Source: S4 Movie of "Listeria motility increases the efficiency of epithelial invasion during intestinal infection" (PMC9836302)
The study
The authors image Listeria monocytogenes (Lm) on pieces of mouse and human small intestine, and use computer models, to ask how the bacteria's growth temperature and motility affect their contacts with the gut lining.

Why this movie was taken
It shows bacteria cultured at 37°C (Lm-37) before being added to tissue; a companion movie uses bacteria cultured at room temperature. Mouse ileum was removed, opened to expose its inner surface, infected with 1x10^8 Lm (murinized strain according to the text, able to bind mouse E-cadherin) and filmed by two-photon microscopy. Green: bacteria (BacLight-Green). Bright red spots: fluorescent beads, added to control for drift. Dim red background: probably rhodamine-dextran in the fluid, as described for these experiments. Dark ovals on the red background: villi. Blue is not explained in the caption; it may be DAPI or tissue signal. Single panel; 250 frames, about 0.1 s apart, for about 25 s. Clock is min:sec.msec. Scale bar 50 µm.

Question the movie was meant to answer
How do the green bacteria behave over these seconds, and where are they relative to the beads and the villus surface?

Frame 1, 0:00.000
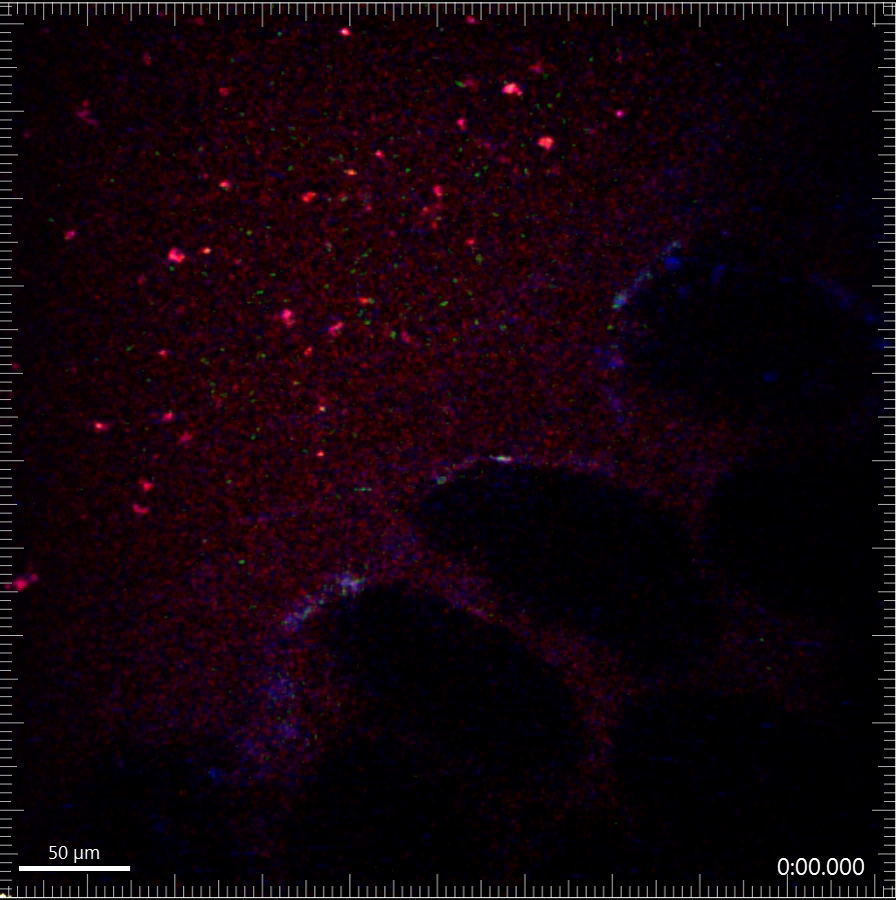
The system is the luminal surface of a mouse ileum explant, where *Listeria* must cross fluid and mucus before touching a villus. The dextran-filled fluid outlines several villi as dark ovals, because an intact epithelium keeps the probable tracer out of the tissue. In other work, the bacterial surface protein InlA binds E-cadherin, which is mostly hidden in cell junctions but exposed where cells are shed at villus tips and around goblet cells; the murinized strain can bind the mouse protein. Reaching such sites depends on transport. *Listeria* typically builds flagella at room temperature, while at 37°C the repressor MogR shuts down flagellar genes in most strains. These 37°C-grown bacteria would therefore be expected to move mainly by Brownian motion and fluid flow, and the beads, which cannot swim, show how much movement is passive.

At the start, most BacLight-labelled bacteria are dispersed as small specks in the open lumen, intermingled with beads tens of micrometres from the nearest villi, and few are visible in the gaps between villi. Patches of bacterial-channel signal line some villus tips, overlapping the unexplained third channel, so they could be attached bacteria, mucus or tissue autofluorescence. A single frame cannot show whether any bacterium is swimming.

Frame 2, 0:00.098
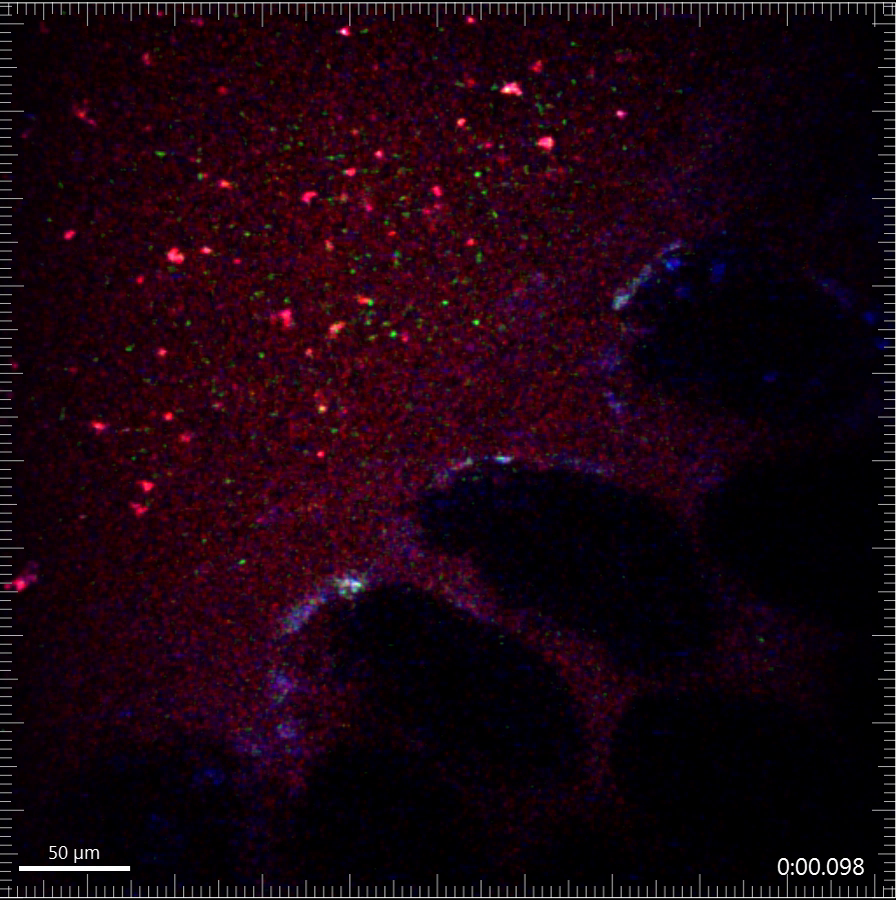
Over this tenth of a second the luminal fluid carries nothing visibly toward the tissue. The beads hold their positions to within about a micrometre and the villus outlines are unchanged, so neither fast bulk flow nor muscle contraction is shifting the scene. *Listeria* remain scattered among the beads, and a relatively isolated bacterium in the open fluid near a villus tip stays essentially in place. More bacteria stand out, but bead, dextran and villus-edge signals brighten too, so this is not evidence of new arrivals.

Lack of visible travel fits cells without working flagella, but is a weak test: Brownian motion should move a micrometre-sized cell only about half a micrometre in this time, and typical swimming only one or two. Faint specks also cannot be matched confidently between frames. The villus-tip patches stay put, as expected for anything held at the surface, whether bacteria, mucus or tissue.

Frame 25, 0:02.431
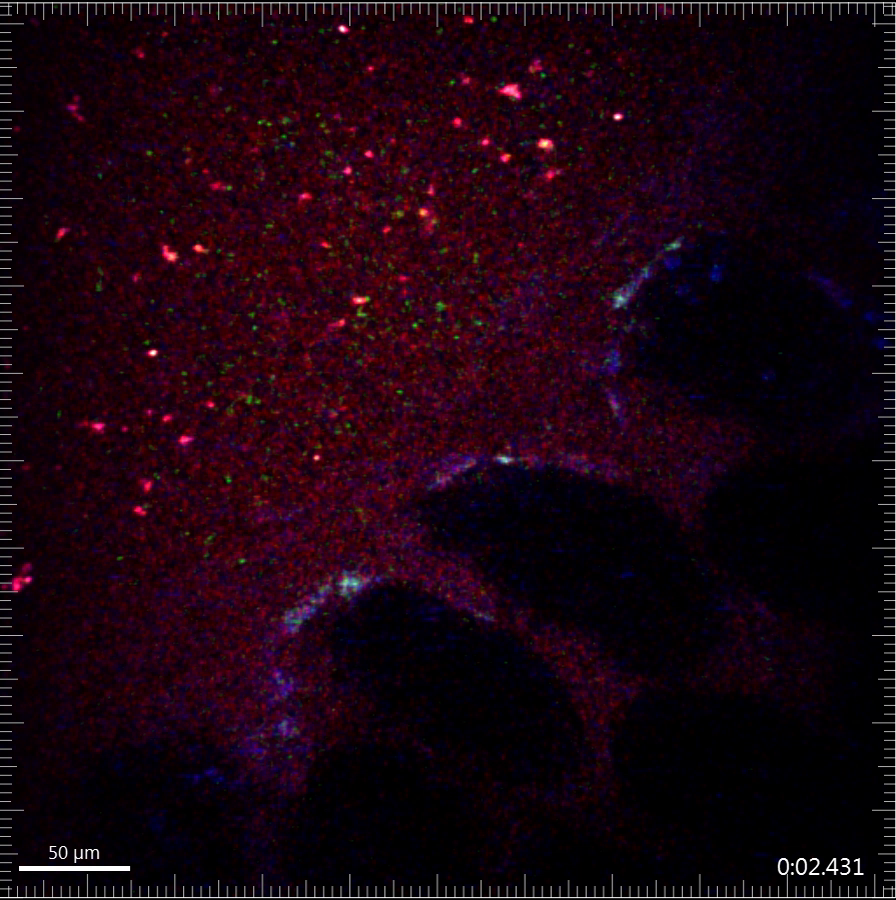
The luminal fluid now creeps slightly past a stationary tissue, and nearly all *Listeria* stay in the lumen without visibly gaining on the epithelium. Over 2.3 s, villus outlines hold their places while beads more than about 200 µm from the villi shift about 3–5 µm, mostly sideways or away from them, and those within 140 µm typically move 1–2 µm. This is not stage drift; slow shear flow plus Brownian motion is more likely, perhaps damped by mucus near the tissue. Several beads fade in, as expected when particles move through the thin optical section.

The bacteria remain a loose cloud among the beads, some persisting beside the same bead, and a speck near the lower villus tip stays almost in place. This favours mostly passive, non-flagellated cells. One speck is an exception: from the mouth of the gap between the uppermost and middle villi it travels about 16 µm toward the uppermost villus in 1.8 s, pausing once. At about 9 µm/s it is far too fast for diffusion, so either a local current carried it or it is a rare swimmer; no bead lies close enough to tell.

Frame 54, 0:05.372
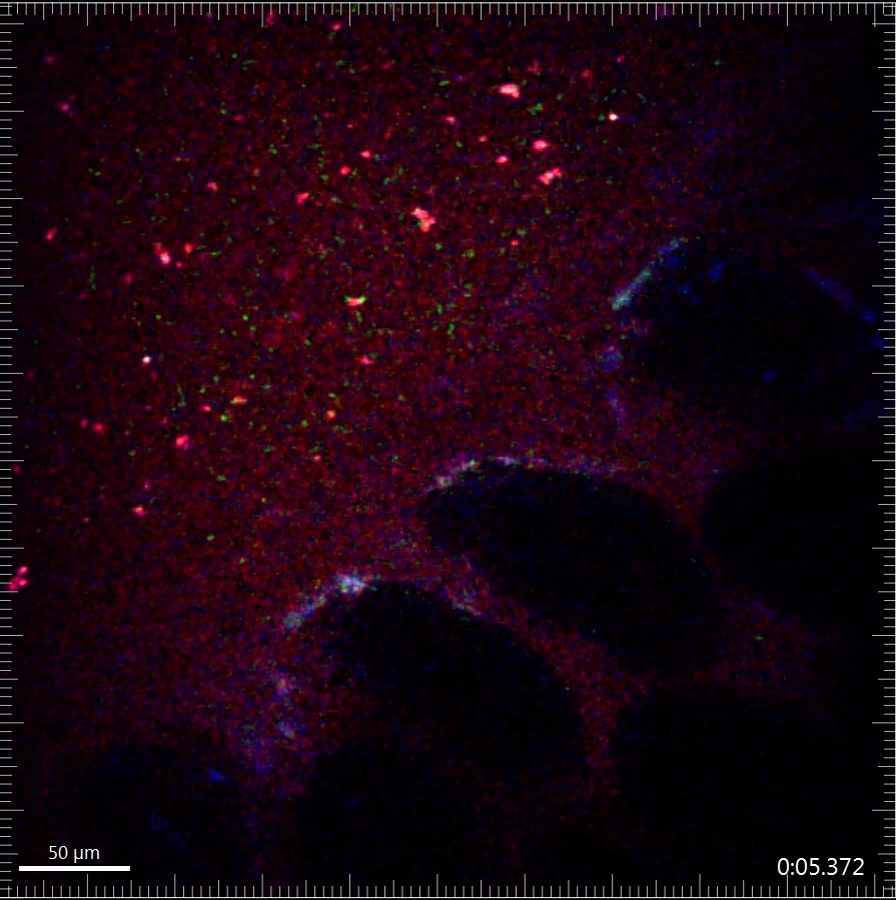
*Listeria* in the lumen are still riding passively in slowly creeping fluid. Over 2.9 s most traceable beads move about 1–3 µm, and up to about 4 µm far from the tissue, mainly away from the villi, while villus outlines and tip patches stay put. This shared direction supports weak flow plus Brownian jitter, and offers little transport toward the epithelium. The bacteria keep pace: a small group lingers beside one bead, its members shifting only a few micrometres, perhaps loosely stuck or simply sharing the same fluid. A bead clump nearby brightens almost in place, probably rising into the optical section. A speck just off the lower villus tip barely moves, probably because flow is slow or mucus holds it there.

Three bacterial-channel specks lie deep in the gap between villi, within about 13 µm of one another and roughly 15–20 µm from the nearest walls. They flicker but keep their places, so a few bacteria probably already sit between villi, held in mucus or sheltered in still fluid rather than bound to epithelium. They were not seen travelling there, and no new attachment is visible.

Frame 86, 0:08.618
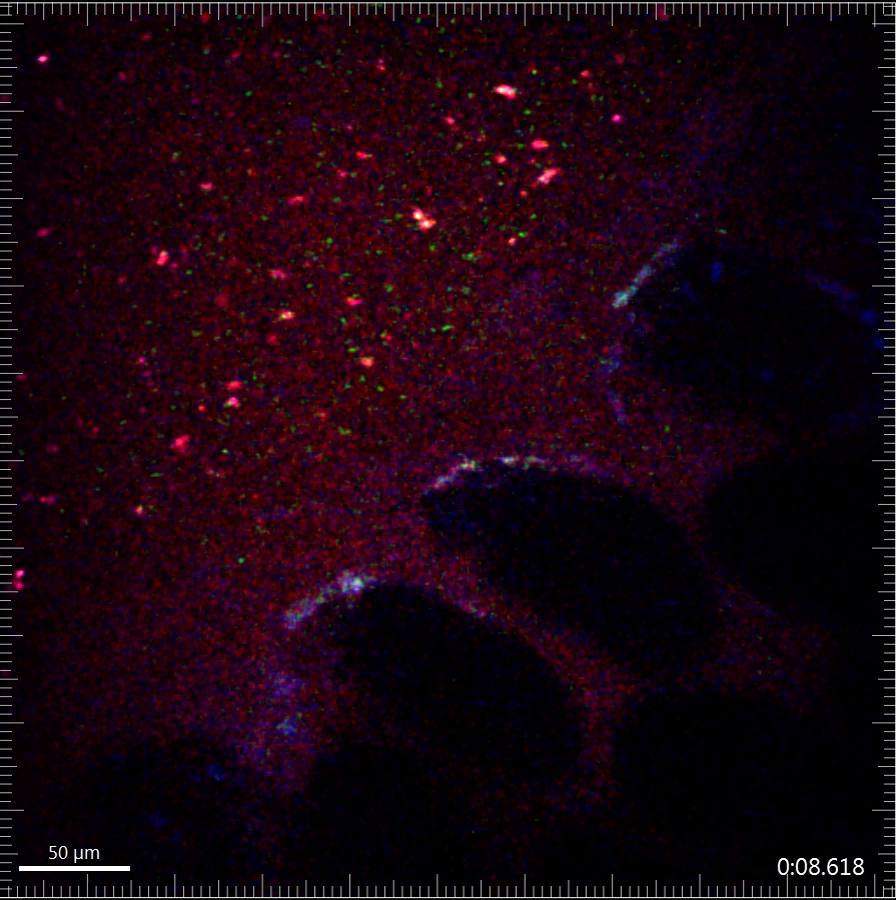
The luminal fluid keeps creeping past a still epithelium, and *Listeria* go with it rather than closing on the villi. Over 3.2 s, traceable beads far from the tissue shift about 2–3 µm, again mostly away from the villi, while many of those nearer it move about 1 µm. This persistent gradient supports slow shear slowed near the surface. One bead emerges among the bacteria, brightens and stays, probably by drifting into the optical section; bacteria presumably enter and leave the same way.

The bacterial cloud still intermingles with beads, and no traceable specks in it make directed runs. The group beside one bead is no longer distinct, which weakens the idea of adhesion, although its members may simply have left focus. One speck off the lower villus tip holds its place. In the deep intervillous gap the brightest speck also stays put, showing in most frames though faint at the end, while its two neighbours dim; this favours retention in mucus or still fluid. Tip patches keep their places, giving no evidence of new attachment.

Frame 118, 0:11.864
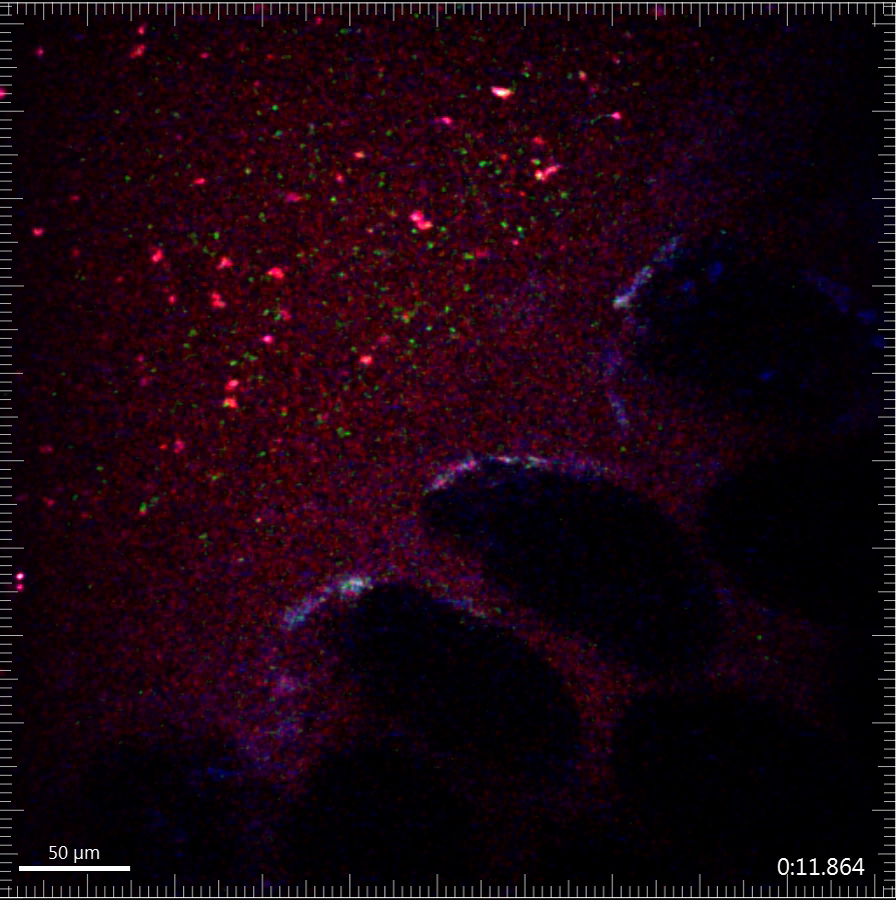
*Listeria* remain suspended in the lumen, and fluid is visibly exchanging through the optical section. Over 3.2 s several beads on the side of the cloud away from the villi fade in over about a second and persist, while others dim. With the villus outlines steady, this fits slow flow with a component across the imaging plane. Traceable beads far from the tissue shift about 2–4 µm, mostly away from it; several closer in move about 1 µm or less, so the shear gradient persists. The bacterial cloud reshuffles without visible directed runs or an advance toward the epithelium.

The brightest intervillous speck shows in almost every frame at one spot, strengthening the case for a bacterium held in mucus or sheltered, nearly still fluid. From about 0:09 another speck appears about 17 µm above the middle villus, at the entrance to a gap, and lingers there; it was not seen arriving, so it probably came from another depth. The middle villus-tip patch is now about a third brighter in the bacterial channel than at the start, but the other two channels rise as well and its place is unchanged, so a small focus change or tissue signal is likelier than arriving bacteria.

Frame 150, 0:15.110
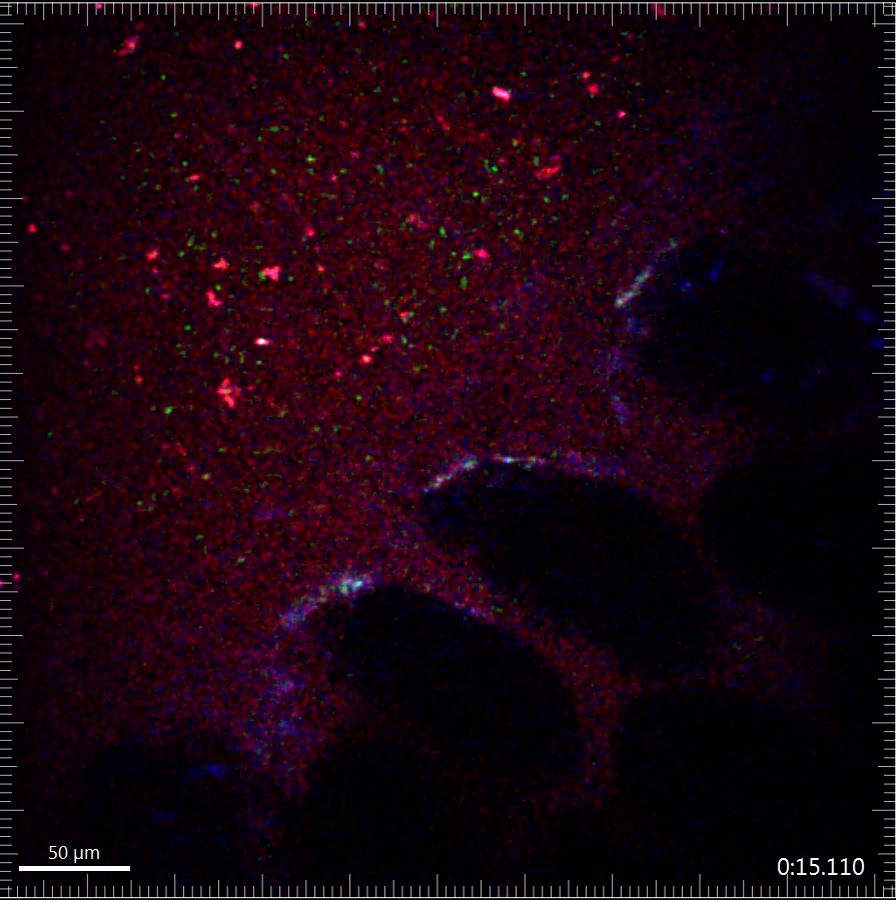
*Listeria* stay suspended in slowly creeping fluid, and the clearest activity is particles turning over through the optical section. One bead clump among the bacteria fades progressively over the 3.2 s without moving more than about 2 µm, while others nearby brighten and persist. Two neighbouring bead spots become one lobed cluster, probably a loose aggregate tumbling or rising into focus. Such out-of-plane movement also explains why bacterial specks come and go without swimming.

Far from the villi, traceable beads shift about 3 µm away from them, while several closer beads move about 1 µm or less, so the weak shear persists. The bacterial cloud shows no directed runs or advance toward the epithelium. Two bacteria near tissue behave differently from the cloud: the intervillous speck shows in most frames at the same spot, and the speck above the middle villus keeps its place without touching the surface, as expected if mucus or still fluid holds them. Tip patches remain in place; after 15 s without visible new attachment, delivery to the epithelium looks limited by slow transport, although faint arrivals could be missed.

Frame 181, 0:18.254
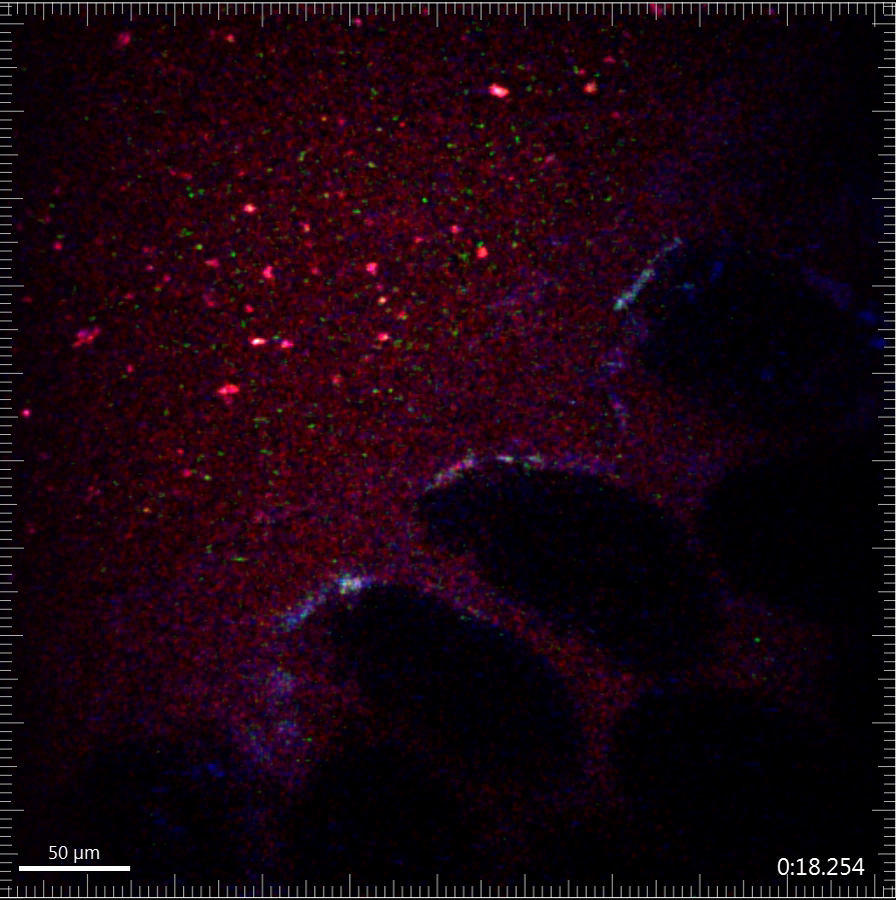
Luminal fluid keeps renewing the particles in the optical section, while *Listeria* in the cloud stay suspended away from the epithelium. Several beads within the bacterial cloud emerge over about 1–2 s and persist, as neighbouring beads and a clump nearer the villi fade almost in place. The lobed cluster shrinks to a compact spot, so it is probably tumbling or partly leaving focus. With the tissue still, this supports slow movement across the imaging plane, which would also reshuffle the bacteria. Drift within the plane remains slow: the farthest beads shift about 4 µm away from the villi, most others 2 µm or less.

No bacterium in the cloud makes a clear directed run, consistent with non-flagellated cells carried by flow and Brownian motion. The intervillous speck stays at nearly the same spot, favouring local retention in mucus or still fluid. At about 0:17.6 the speck above the middle villus shifts some 3–4 µm nearer the surface, to about 14 µm, and lingers again; a step between holding points in mucus or a small local fluid movement could do this, and contact is not reached. Villus-tip patches stay fixed, without convincing new attachment.

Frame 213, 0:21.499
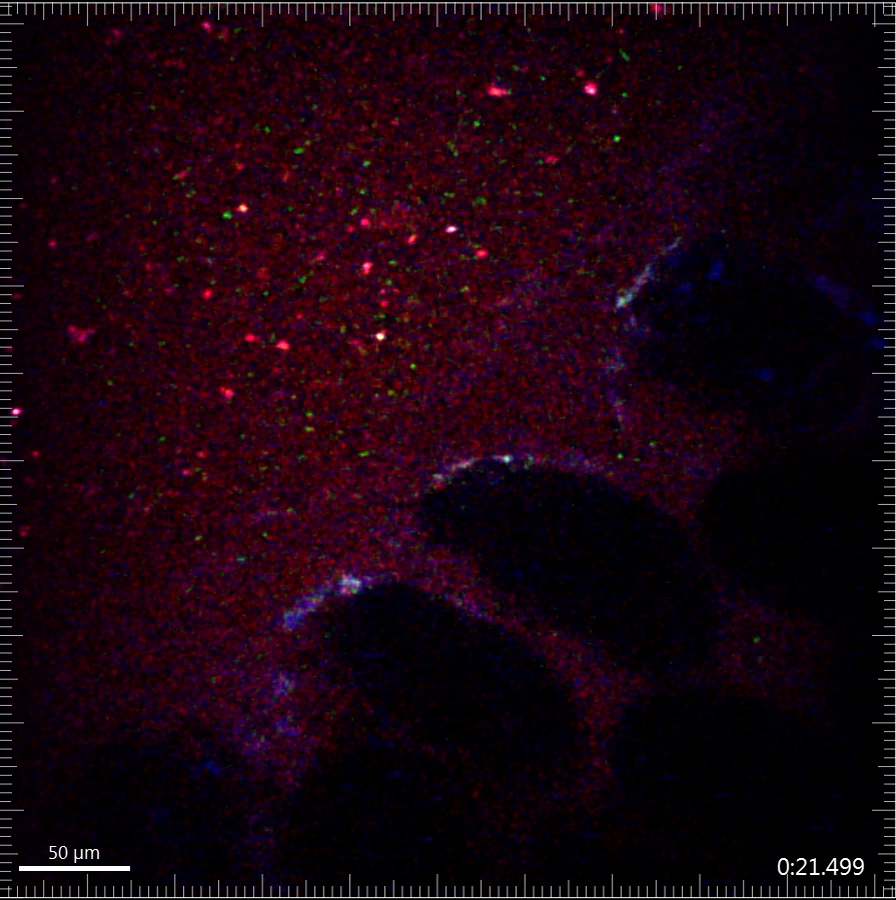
*Listeria* stay suspended and mostly passive, with slow flow still moving particles sideways and through the optical section. Over 3.2 s, traceable beads farthest from the villi shift about 3–4 µm away from them, while many closer beads move about 2 µm or less, so the gradient expected of shear slowed near tissue continues. One bead among the bacteria fades out, another dims progressively, and a third emerges and persists, while the villus outlines stay still.

The bacterial cloud reshuffles without a clear directed run or net advance. A bacterial speck recurs a few micrometres from one slowly drifting bead, which fits shared fluid motion better than swimming. The brightest deep intervillous speck persists, creeping only about 1 µm, while its last neighbour fades from view.

The speck about 14 µm above the middle villus, at the entrance to a gap, keeps its place for most of this interval and is bright at the end. It has now lingered within a few micrometres for about 12 s, so something near the tissue, probably mucus or stagnant fluid, holds it; it has not reached the surface. A second speck appears beside it at the end. Tip patches keep their places, so no new attachment is established.

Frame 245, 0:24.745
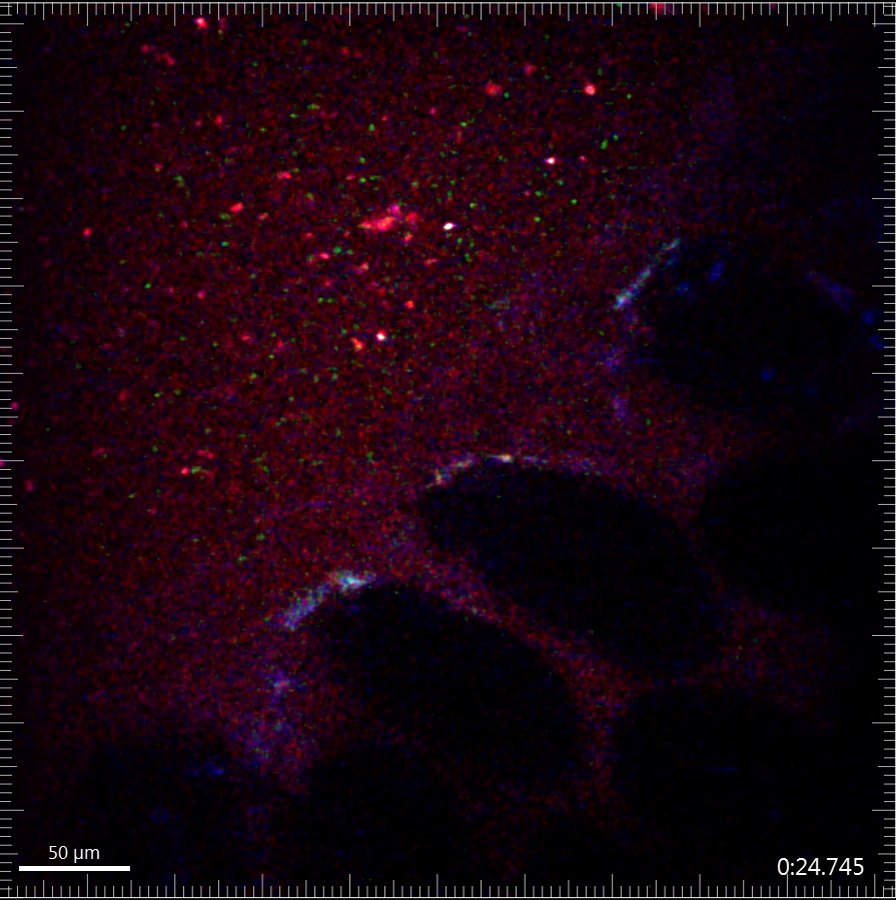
*Listeria* in the cloud end this stretch still suspended in the lumen, as slow movement across the optical section brings deeper or shallower fluid into view. Among the bacteria, about 120 µm from the nearest villi, a faint haze in the bead/dextran channel grows almost in place into an irregular cluster roughly 28 by 13 µm. It is probably a bead aggregate, or beads trapped in mucus or shed debris, entering focus, since assembly from separate beads is not seen. Traceable beads far from the tissue shift about 2–3 µm, while several closer ones barely move.

Near the tissue, one bacterium does move. The second speck at the gap mouth, after hovering within a few micrometres until 0:23.1, travels about 10 µm toward the uppermost villus in 1.3 s and then stalls more than 10 µm short of it. At about 8 µm/s this is not diffusion; a brief local current or a rare swimmer could explain it. Its neighbour above the middle villus is last seen near 0:22.9, after about 14 s in place, so it lingered and left focus or moved away without binding. The deep intervillous speck stays, shifting slightly and faint at the end. Tip patches stay in place, with no new attachment established.

